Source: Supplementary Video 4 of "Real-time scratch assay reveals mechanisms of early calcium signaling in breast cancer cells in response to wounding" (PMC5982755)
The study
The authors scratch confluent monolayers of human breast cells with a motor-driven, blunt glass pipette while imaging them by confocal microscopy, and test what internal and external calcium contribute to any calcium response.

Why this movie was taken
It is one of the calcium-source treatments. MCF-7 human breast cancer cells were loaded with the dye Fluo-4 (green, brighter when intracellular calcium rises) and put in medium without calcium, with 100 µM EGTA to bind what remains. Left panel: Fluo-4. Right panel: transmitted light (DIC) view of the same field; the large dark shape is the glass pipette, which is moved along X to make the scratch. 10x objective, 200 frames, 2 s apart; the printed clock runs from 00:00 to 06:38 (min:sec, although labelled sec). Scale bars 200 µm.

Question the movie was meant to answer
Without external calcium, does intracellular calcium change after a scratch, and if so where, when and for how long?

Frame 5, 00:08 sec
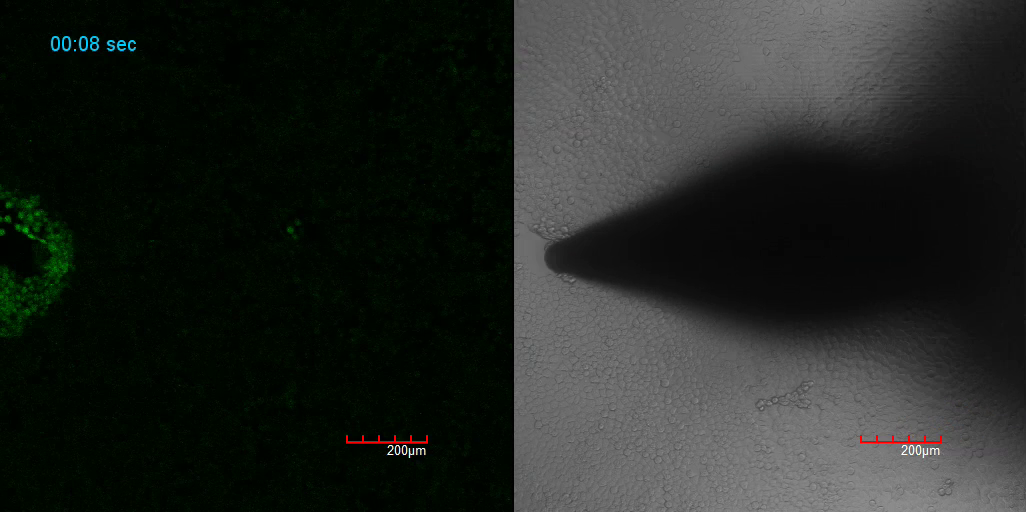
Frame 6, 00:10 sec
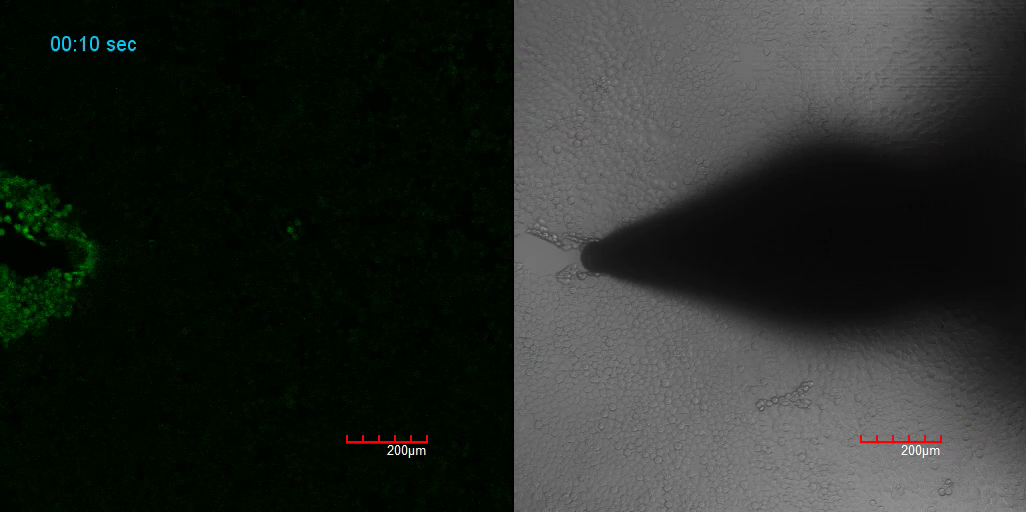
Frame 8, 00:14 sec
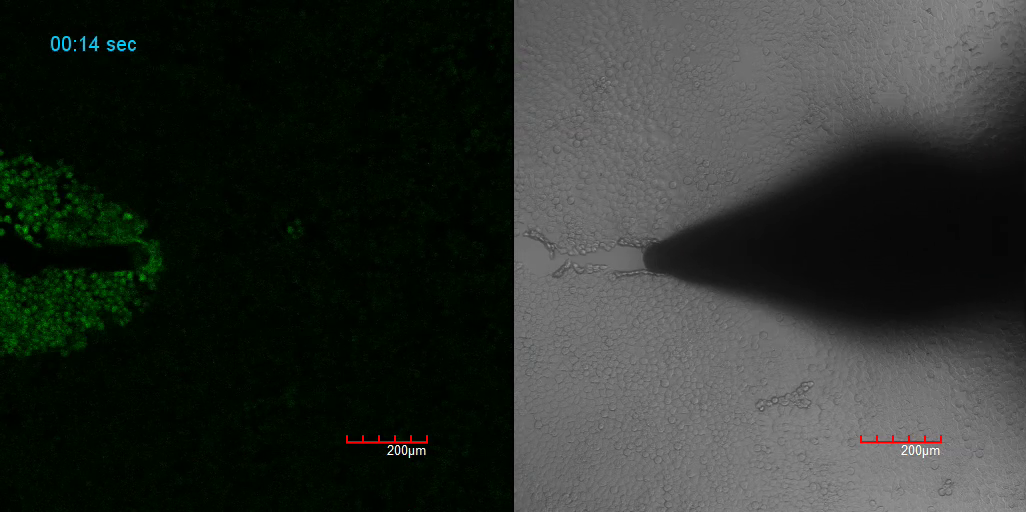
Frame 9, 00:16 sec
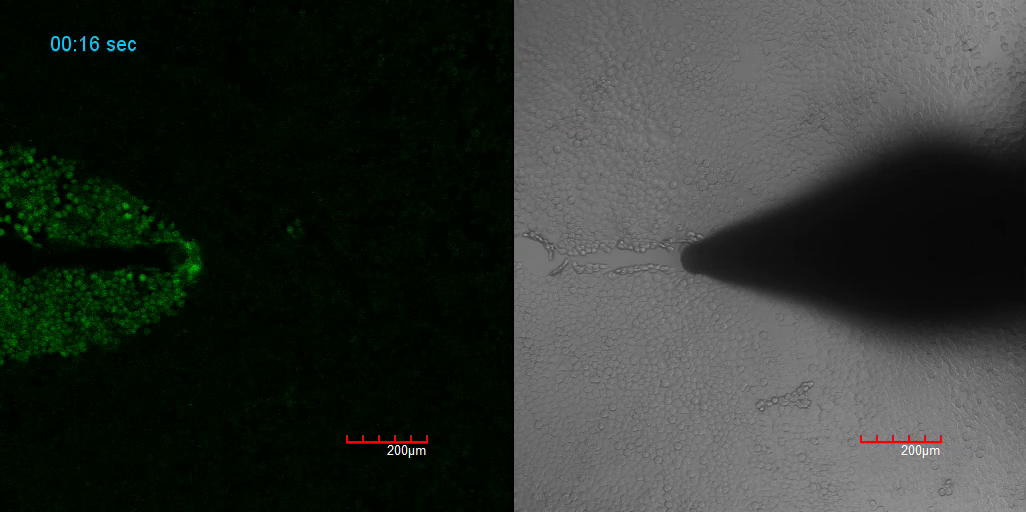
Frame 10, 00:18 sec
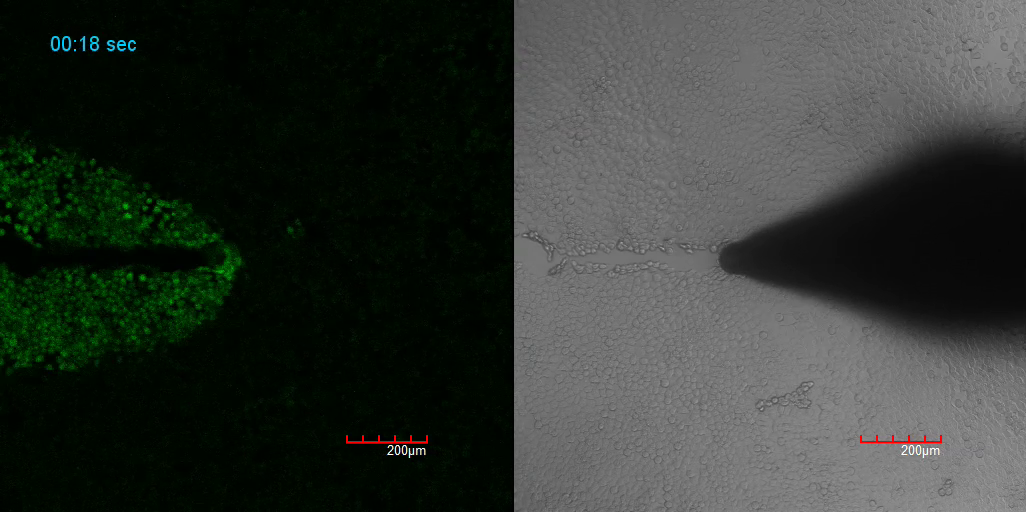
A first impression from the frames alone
The calcium front does not slow as much as a single burst of ATP thinning out would require, which points to relay or continued release. Shown: the Fluo-4 front reaches roughly 200 µm about 10 s after injury, 400 µm at about 38 s and 600 µm at about 72-80 s (distances and times from the notes). Distance squared over 4 x time is then about 1000, 1050 and 1130-1250 µm²/s, so it is flat or rising. The front also stays only a cell or two thick at 400 µm. Known: small molecules such as ATP diffuse at only a few hundred µm²/s, and a threshold contour from one burst at a line source should fall increasingly behind square-root-of-time, then stall. Inference: scaling near the square root of time hides a front that keeps being fed, either by responding cells releasing ATP or by damaged cells leaking for a minute. The notes treat the spread mainly as diffusion. Here it continues without external calcium, so any relay would have to run on store calcium or on receptor signalling alone.

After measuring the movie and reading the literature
Wound calcium front slows as spreading ATP would
After one scratch in calcium-free medium, the calcium front slows from about 12-20 to 6-7 µm/s, roughly as a diffusing signal should, and its timing cannot tell a single large ATP burst from continued leakage and gives no clear evidence of relay.

When a monolayer of MCF-7 cells is scratched in calcium-free medium, a calcium rise sweeps outward. The first reader noticed that distance squared over four times time stays flat or rises, and argued that one ATP burst would fall behind, so the signal must be relayed or continually released. The decisive tests (medium flow, release blockers, an ATP sensor, the ATP threshold, a larger field) cannot be run on this movie, so cause stays inferred.

What is seen: I timed onset across the field and gave each wound position its own injury time. The front slows from 12-20 to 6-7 µm/s. The index rises in 6 of 16 wound segments, all on the upper flank, and falls in 10, including 8 of 8 on the lower flank and all four beside the oldest wound, where the reader looked. A 4 s response lag makes it fall in 16 of 16. Against my reading, the lag-free local slope on the upper flank still rises, from 1430 to 2063 µm²/s.

The inference fails on theory. A line burst gives an index of D times ln(T/t), which for D of 330-400 falls only 23-31% between 10 and 52 s if the source is far above threshold. At D = 330, burst, 30 s leak and constant leak fit both flanks almost equally (rms 3.39, 3.31, 3.34 s). The burst needs a 3-4 s lag and leaves larger trends with distance; the leak needs more ATP. At an assumed 0.1 µM threshold the burst asks for about 1e9 ATP per µm of wound, close to what lysed cells might hold (inference). Constant-speed relay fits worse; a decaying relay was not tested.

The normal-calcium movie warns against the index: on its upper flank it rises in 2 of 3 column ranges, in one of them while responders drop to 23%. The calcium-restoration movie has one rising and one falling flank. Left-right differences suggest uneven damage or flow, but flow is untested.

Still open: amplitude and responding fraction decline little to 600 µm, and the front leaves the field before any stall.

The source paper plots this front (Fig. 5D) and suggests increased ATP release or gap junctions without kinetics. In astrocytes, passive distal ATP diffusion has been argued against regeneration. New here is only the timing measurement, in one movie with partial support from a second.

Verdict: a slowing, diffusion-like front. Timing alone does not support relay, and leak versus burst is undecided.

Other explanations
1. Continued leak from damaged edge cells (within the 65%; about even with the burst). For: no lag needed, smaller trends, better on the upper flank; a constant line leak gives constant r²/4t. Against: the lower flank and the oldest wound fall, and more ATP is needed.
2. Relay by responding cells (about 17%). For: peak amplitude and responding fraction decline little to 600 µm (paper Fig. 5C), narrow front, late upper-flank rise. Against: speed drops 2-3 fold and constant speed fits worse. Only a constant-speed relay was tested; a partial, decaying relay was not. The paper's uncrossed 500 µm gap (normal calcium) is no test, since a relay would also fail there.
3. Pipette-driven flow or uneven damage as main cause of the departure from a burst (about 18%). For: flanks differ nearly twofold in arrival near the wound (3.8 vs 6.6 s at 200 µm), and the normal-calcium movie is also asymmetric. Against: no DIC motion outside the wound strip apart from one loose clump, but no floating tracer exists, so flow is untested; the restoration movie is symmetric near the wound.
4. Analysis artefact: threshold and drift rejected. Injury timing and a 2-4 s lag matter for the ratios.
5. Why the wave goes farther in zero calcium: slower ATP breakdown, more free ATP4- or opened hemichannels. General knowledge, untested here.

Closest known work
NEAREST: PMC5640625 (opened, passages). Astrocytes: distal wave is ATP released near the stimulus and passively diffusing 'as a continuous flow'; a regenerative process is argued against after cells were removed by scratching. Same question and mechanism; differs in cell type and point stimulus. What is left as new is only the onset-time measurement of this front in scratched MCF-7 without calcium.
PMC5982755 (opened): source; front plotted, ATP/P2Y2 dependence shown, increased ATP release suggested, no kinetic analysis.
PMC4686426 (opened, passages): wounded epithelial cells and ATP over hundreds of µm; derives a finite reach for a diffusing burst of ligand.
PMC2857883 (opened, but little beyond the abstract returned): A549 and PC3; stanniocalcin-1 makes bystander cells release ATP, a relay precedent.
PMC13738708 (abstract only): endothelial front slows and stops at 197 µm.
PMC5553643 (abstract only): microglial waves with or without external calcium.
Macdonald et al. 2008 (seen only in a reference list): title argues for partly regenerative astrocyte waves; a lead.

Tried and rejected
Constant-speed front: worse than r² law. Fixed grey thresholds: pattern unchanged. First control table used the wrong wound centre (262 instead of 298 px), discarded and redone. Moving debris as flow tracer: none usable. Burst with D = 700 or more on both flanks: worse. Leak with D = 700-1500: lower rms but D too high for ATP. Flat or rising r²/4t as proof of feeding: in the normal-calcium movie the upper flank rises in 2 of 3 column ranges (445 to 724 with responders down to 23%; 291 to 794 with 59%) and not in the third, where it falls from 633 to 458; this counts responders only. Steepness of the front as proof of relay: not tested against a known threshold spread. Searches for a remembered epithelial release-and-diffusion paper failed.

